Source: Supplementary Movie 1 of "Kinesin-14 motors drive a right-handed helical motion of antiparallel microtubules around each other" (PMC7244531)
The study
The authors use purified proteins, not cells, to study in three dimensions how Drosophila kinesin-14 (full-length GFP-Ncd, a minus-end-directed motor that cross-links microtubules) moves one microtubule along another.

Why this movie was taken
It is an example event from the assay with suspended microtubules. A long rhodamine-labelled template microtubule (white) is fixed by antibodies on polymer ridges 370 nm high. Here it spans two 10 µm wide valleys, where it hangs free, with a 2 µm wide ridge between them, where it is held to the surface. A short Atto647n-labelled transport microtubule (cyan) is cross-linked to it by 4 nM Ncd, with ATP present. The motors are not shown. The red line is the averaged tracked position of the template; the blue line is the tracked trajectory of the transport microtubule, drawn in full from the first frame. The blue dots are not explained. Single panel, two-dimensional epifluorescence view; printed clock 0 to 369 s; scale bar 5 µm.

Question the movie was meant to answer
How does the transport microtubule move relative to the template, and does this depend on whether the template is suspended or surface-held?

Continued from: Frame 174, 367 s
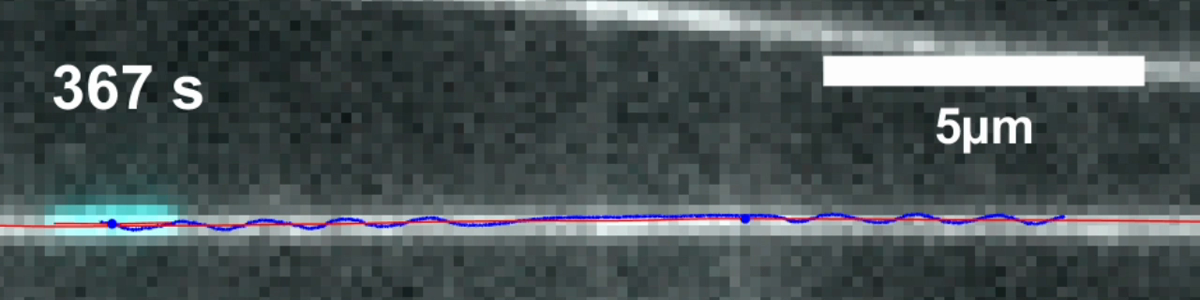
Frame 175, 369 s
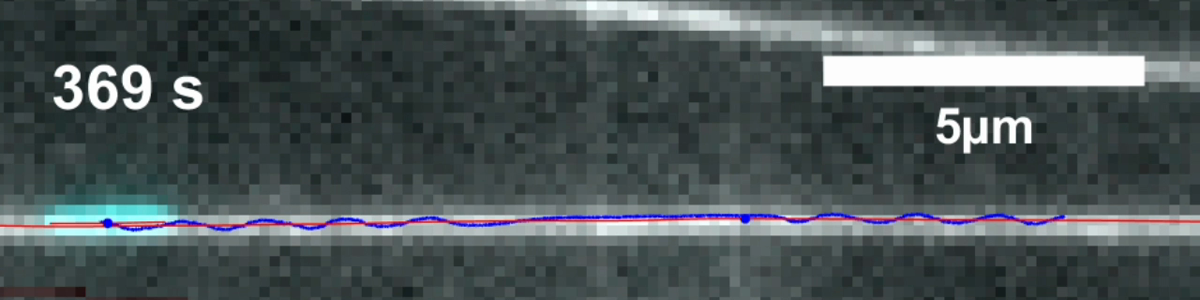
Ncd is still sliding the transport microtubule forward along the suspended template, with no new crossing in these last 2 s. The tracked centre advances roughly 70 nm, compatible with the earlier speed given how short the interval is, and stays on the side it reached after 363 s. The microtubule remains alongside the template to the end, so enough Ncd bridges evidently persist to keep the pair cross-linked, and neither release nor stalling is seen.

Over the whole run, Ncd produced eight crossings before the ridge blocked further ones and ten after it, while forward sliding continued throughout. This best fits motor steps that carry a sideways component, with microtubules circling each other wherever the whole circumference is accessible. The right-handed sense still rests on the blocking argument. As this is one pair seen in two dimensions, direct height measurements and more pairs would be needed to confirm it.

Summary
Ncd bridges slide the transport microtubule along the template and, where the template hangs free, also carry it sideways around it. The transport microtubule advances about 15 µm in 369 s, averaging 40 nm/s, without releasing or visibly stalling. Sustained sliding suggests an antiparallel pair, since Ncd holds parallel pairs static in surface assays [PMC5992172], although polarity is not marked.

In the first valley, its centre crosses the template axis eight times between about 8 and 108 s. It swings roughly 40-85 nm to either side with a period near 30 s. On the ridge, from about 108 to 209 s, it stays on one side while sliding continues, slowing to 29 nm/s between 124 and 162 s. Crossing resumes near 223 s, once the whole overlap hangs free, and nine more follow by 364 s.

The best explanation is that motor steps carry a consistent sideways component. Several bridges add these into a torque, and the surface resists it by barring passage underneath.

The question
The transport microtubule moves forward throughout, and its sideways cycling depends on suspension. The movie answers this clearly for this pair. It answers only partly whether the motion is helical, because height is unseen.

The frames at 8-108 s and 223-364 s show repeated crossings over the two valleys. Those at 124-209 s show the microtubule held on one side at the ridge while it slides; 191 s is a good example. Recovery afterwards argues against lasting loss of torque. Rocking across the top does not readily explain the hold on one side. In the study's companion movie with the template held on glass, a transport microtubule likewise stays about 45-65 nm to one side for 283 s and never crosses.

If the barred passage is underneath and the image is unmirrored, the helix is right-handed, which agrees with the rotation Ncd gives gliding microtubules [PMC9235856].

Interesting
1. Distance per turn seems slightly steadier than timing. Across overlapping suspended cycles, distance varies by about 5% around 1.26 µm and duration by about 7% around 29 s, and faster sliding goes with shorter cycles: the one from about 322 to 350 s takes 28 s at 49 nm/s, against about 32 s for one at 41 nm/s with a similar distance. One stepping process may thus set both motions. Confidence is low, as the difference is small. Varying ATP while tracking in three dimensions would test it: pitch should hold while speed changes.

2. Sliding slows on the ridge but is slowest, about 26 nm/s, at 124-142 s with only about half to two-thirds of the overlap supported. It recovers to about 38 nm/s by 168-172 s, with most of the overlap still supported. In the glass-held companion movie sliding averages 44 nm/s, as fast as here over the valleys, and also fluctuates. Support or blocked torque alone therefore seems an unlikely cause; fluctuating bridge number may contribute. Confidence is low to moderate. Imaging GFP-Ncd alongside the microtubules and comparing many ridge passages would help.

3. The leading end crosses first in some crossings but not in others (near 52, 281 and 308 s), and the first side-to-side swing after the ridge takes about 30 s, twice the usual time. While the rear was still on the ridge near 192-210 s, the front already lay closer to the template axis. A stiff rod may be steered at its front while its rear is held. Confidence is moderate for the tilt on leaving the ridge, and low for a regular tilt in free crossings and for the cause. Tracking both ends in three dimensions, with different overlap lengths, would test this.

